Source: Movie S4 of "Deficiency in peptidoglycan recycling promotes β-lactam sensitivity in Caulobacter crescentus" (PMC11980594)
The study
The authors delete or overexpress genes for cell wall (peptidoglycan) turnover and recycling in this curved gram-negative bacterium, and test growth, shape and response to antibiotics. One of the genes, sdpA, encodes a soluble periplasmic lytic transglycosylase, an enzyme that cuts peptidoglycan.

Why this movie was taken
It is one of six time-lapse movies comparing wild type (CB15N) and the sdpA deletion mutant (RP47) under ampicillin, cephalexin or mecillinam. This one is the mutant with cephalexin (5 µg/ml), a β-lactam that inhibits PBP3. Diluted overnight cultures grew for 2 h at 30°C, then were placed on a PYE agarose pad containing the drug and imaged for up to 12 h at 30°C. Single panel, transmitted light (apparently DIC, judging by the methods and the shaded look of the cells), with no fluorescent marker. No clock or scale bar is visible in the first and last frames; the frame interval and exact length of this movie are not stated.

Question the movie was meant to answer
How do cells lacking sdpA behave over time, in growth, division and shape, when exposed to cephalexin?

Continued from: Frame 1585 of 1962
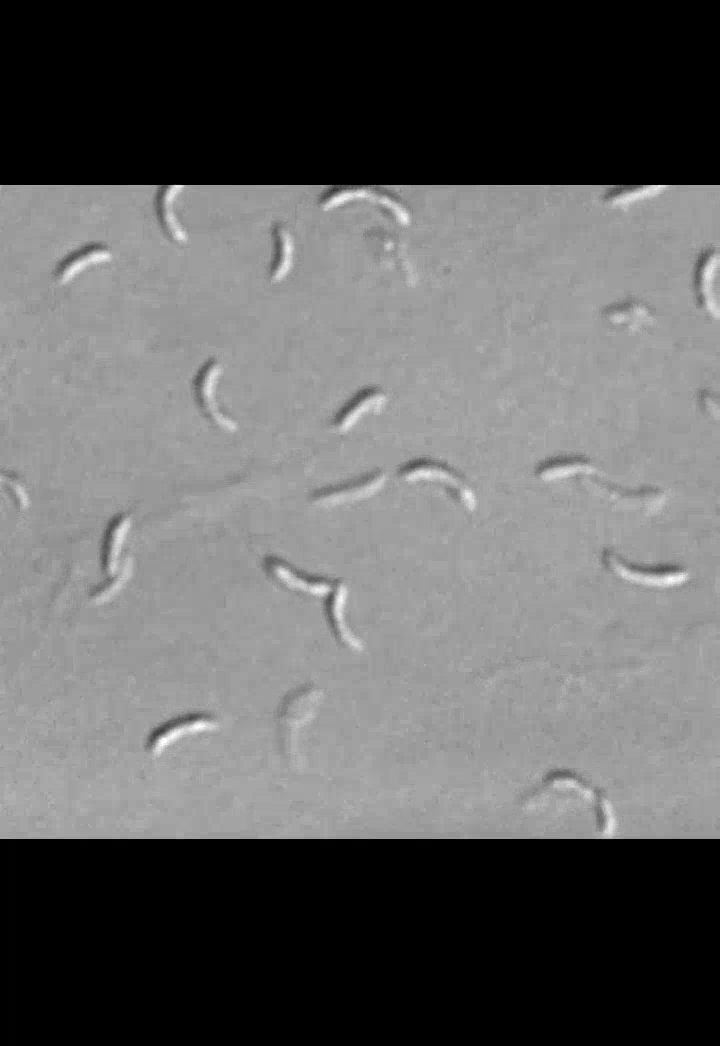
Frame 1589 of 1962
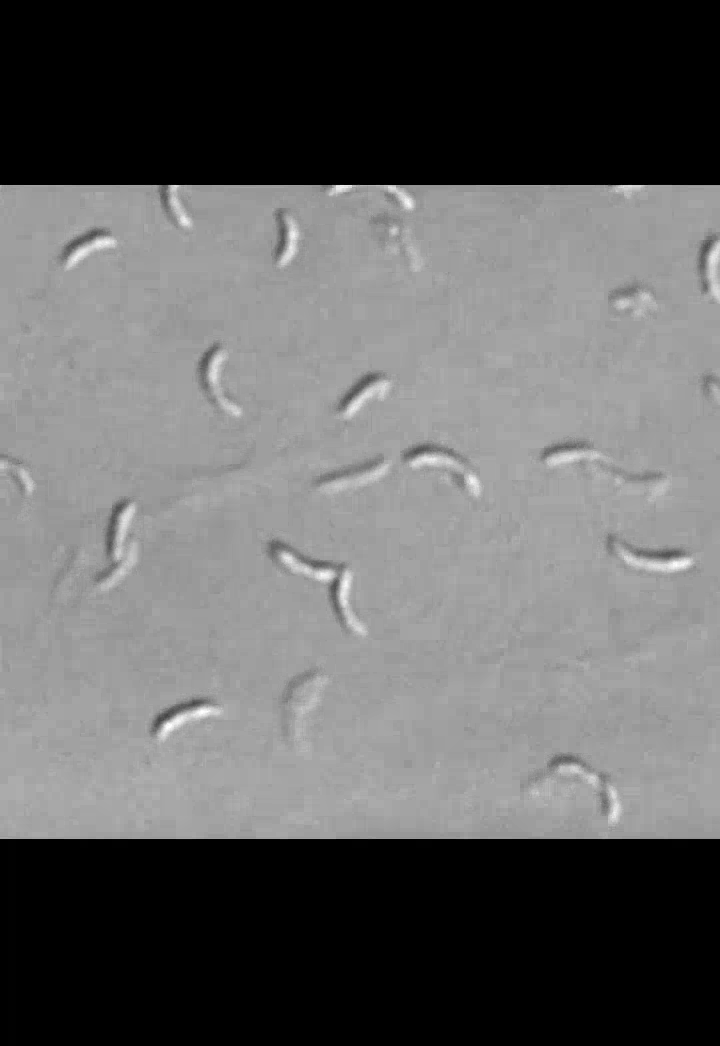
The mutant cells show no biological change here: the intact crescents stay arrested, with the same length, curvature and contrast, and none constricts, separates or lyses. These are neighbouring camera exposures, about three minutes apart if the movie spans 12 h. That is too short to reveal slow growth or leakage, and since earlier cells took several exposures to fade, only the onset of a lysis could have been caught.

Intact cells, the pale central cell and drained ghosts all shift together by the same amount, keeping their spacing, so this is a jump of the pad or stage rather than motility. The V-shaped pair keeps its angle and tip contact through the jump, but because the whole field moves as one, this does not test whether the two cells are physically joined. The hook on the short crescent and the broad outline of the oldest ghost are also unchanged, so neither damaged envelope visibly swells or collapses.

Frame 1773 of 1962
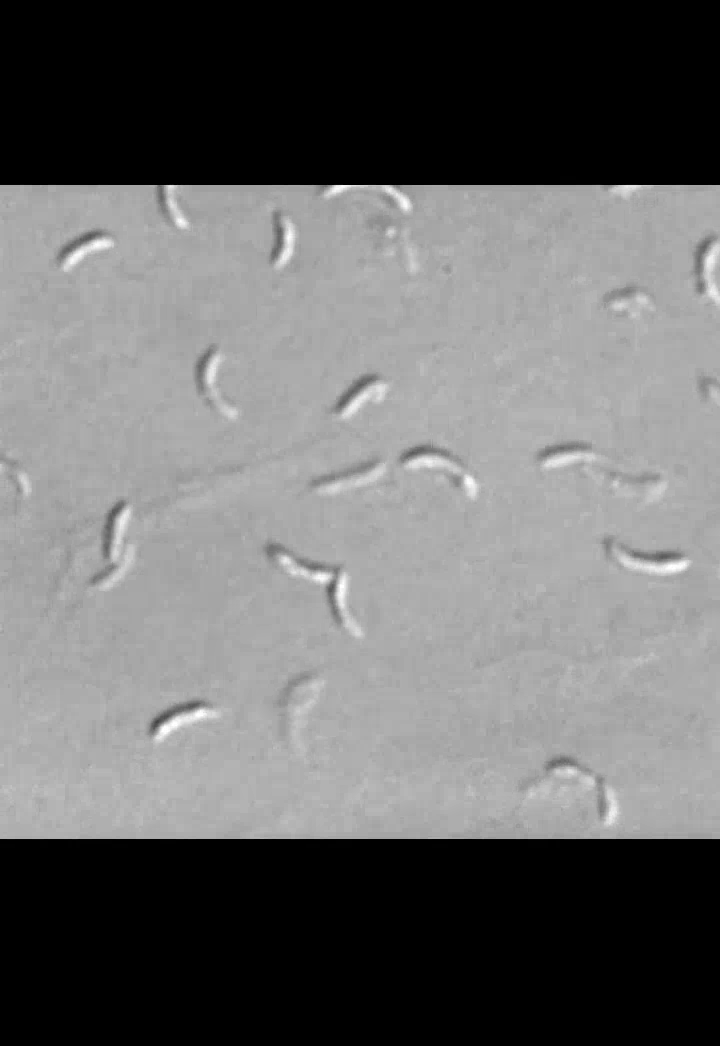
The mutant cells remain arrested, and no new failure occurs. The sharp crescents keep their length and curvature, and none constricts, separates or loses its contents. If the movie spans 12 h, this lasts a little over an hour. The remaining walls are probably no longer being opened fast enough to rupture. Growth arrest could itself be protective, since β-lactams kill best when wall is being made and cut, but these cells could equally be dead with intact envelopes.

In the lower cluster the arched cell and the cell beside it stay dense. The faint area inside the arch, where two neighbours lysed, shows no measurable change, as expected of leftover envelope. The kinked cell's remnants and the oldest ghost are equally steady, so they have already lost most of what can leak out. The pale central cell also holds its outline without recovering.

The hook on the short crescent persists without swelling, so any membrane bulge there is not under enough pressure to grow visibly. Slight blurring of the V-shaped pair's free end and the lower arm of the strongly curved cell matches the earlier focus shift and does not show a new lesion.

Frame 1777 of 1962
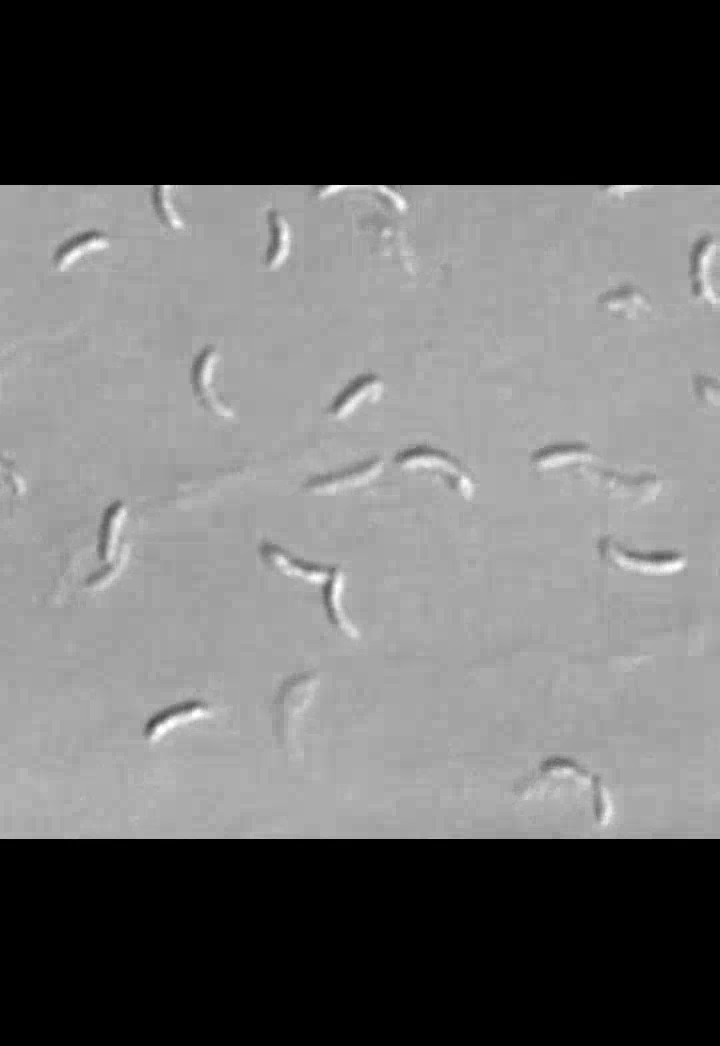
The mutant cells show no new biological change: the intact crescents stay arrested at the same length and curvature, and none constricts, separates or lyses. These are neighbouring camera exposures, about three minutes apart if the movie spans 12 h, so this excludes only a sudden burst and says nothing about slow growth or leakage. Intact cells, the pale central cell and ghosts all move together by the same small step, which is pad or stage drift rather than motility.

The hook on the short crescent keeps its form, so if it is a membrane bulge, it is not expanding now. In the lower cluster the arched cell is unchanged, and the faint envelope remains inside its curve look smoother only because image compression softens all weak texture in this exposure. They therefore give no evidence of membrane collapse.

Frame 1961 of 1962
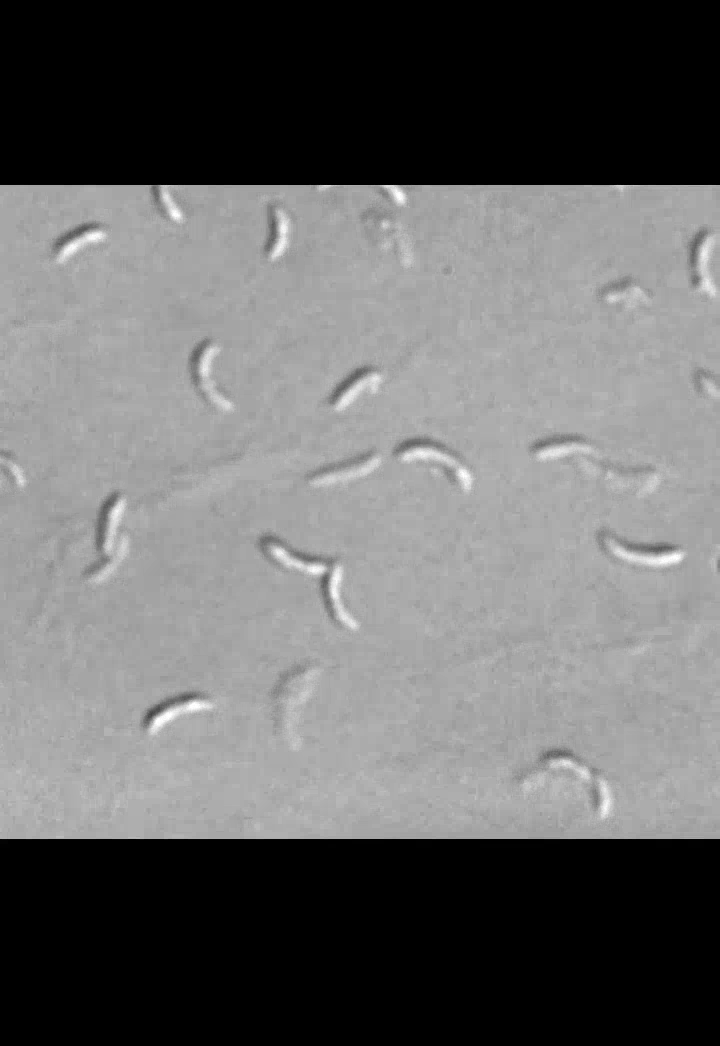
The surviving mutant cells end the movie arrested, with no new lysis and no recovery. The intact crescents keep their length and curvature, and none constricts or separates. If the movie spans 12 h, this lasts a little over an hour, so growth has probably stopped rather than slowed, although DIC cannot tell dormant cells from dead ones. The free end of the V-shaped pair and the lower arm of the strongly curved cell are crisp again, so those cells still have whole envelopes.

The damaged envelopes also persist. The pale central cell and the oldest ghost still hold their outlines, and the short crescent keeps its hook, probably because residual wall and membrane remain after contents leak out. In the lower cluster the arched cell is as dense as before, beside the faint remains of its lysed neighbours.

Across the movie, these cells lengthened by a quarter at most, then stalled without forming long filaments or visibly dividing; several recoiled, and a subset lysed. That shows SdpA is not required for this lysis. In the matching wild-type movie under the same drug, cells grow into filaments several times their starting length and none becomes a ghost early, so loss of SdpA may hasten the arrest and damage, although one movie of each strain cannot prove it.

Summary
*Caulobacter* grows by inserting peptidoglycan between strands that other enzymes cut, and divides by building a PBP3-dependent septum. Here cells lacking the cutter SdpA meet cephalexin, which inhibits PBP3. Times assume frames spread evenly over 12 h. By frame 261 (about 1.6 h), most measured crescents were about 12 to 25% longer and still curved, though some had barely grown. None visibly divided. Little growth followed, and from about frame 400 (2.4 h) the cells were essentially arrested.

Damage then came in a cluster. Between frames 417 and 485 four cells shortened by roughly 7 to 10%; by frame 560 the large lower crescent had become a ghost, two cells of the lower cluster had lysed and the central cell had paled. Later failures were isolated: two cells of the three-cell chain faded together (frames 705 to 857), the strongly curved cell recoiled without lysing (about 813), and the kinked cell lysed (from about 1397, 8.5 h). Probably, cutting outpaced repair locally and contents escaped. No lysis began after frame 1501, and many sharp crescents remained arrested to the end.

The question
Largely answered for this field. Under cephalexin, *sdpA* mutant cells lengthened by at most about a quarter (frames 1 to 261), then stalled (about 400 to 1961) without visible division or long filaments. Intact cells kept their curvature. A subset recoiled or lysed (frames 509, 857, 1501), so lysis does not require SdpA. The matching wild-type movie (Supplementary Movie 3) differs sharply: two isolated cells reach about three and four times their starting size, all become long, often bent filaments, and only a few pale late. Its frame timing differs, but the final extent of growth does not depend on timing. The mutant is therefore arrested and damaged earlier here, consistent with greater sensitivity. In *E. coli*, loss of the transglycosylase Slt also raises β-lactam sensitivity (PMC12318466). With one movie per strain, separate pads and no untreated mutant, SdpA loss is the likely cause but not proven. A specific division block is also unproven, and DIC cannot tell living survivors from dead cells.

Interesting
Growth arrest preceded filamentation in the mutant but not in wild type. Mutant cells do keep growing on the ampicillin pad (Supplementary Movie 2), so they are not simply unable to grow on drug pads, though that pad and drug differ. Perhaps without SdpA faulty strands accumulate and jam wall synthesis. I am confident of the arrest, not of its cause. Replicate pads, drug-free mutants, complementation and fluorescent D-amino-acid labelling would help.

Sudden shortening preceded visible failure: the large crescent recoiled (frames 445 to 465), gained an inner bulge (485), then drained; the central cell shortened before paling. The short and far-edge crescents recoiled too but stayed sharp. This could be turgor loss through a leaky membrane. I am fairly confident of the shortening, because other cells kept their length at the same time. Propidium iodide, a cytoplasmic fluorescent protein and osmotic shifts would test it.

Cells that grew may have been the ones harmed: of seven measured cells that lengthened by more than a tenth, five later recoiled or lysed, while three that barely grew did neither. Active wall growth may make the drug damaging. The numbers are too small for confidence. Sorting many cells by growth rate, or slowing growth before treatment, would test it.

A small hook formed on the inner side of the short crescent near one pole (from about frame 1053, distinct by 1501). It could be a membrane bulge or a misplaced growth zone. Membrane dye, labelled FtsZ and cryo-electron tomography could tell.

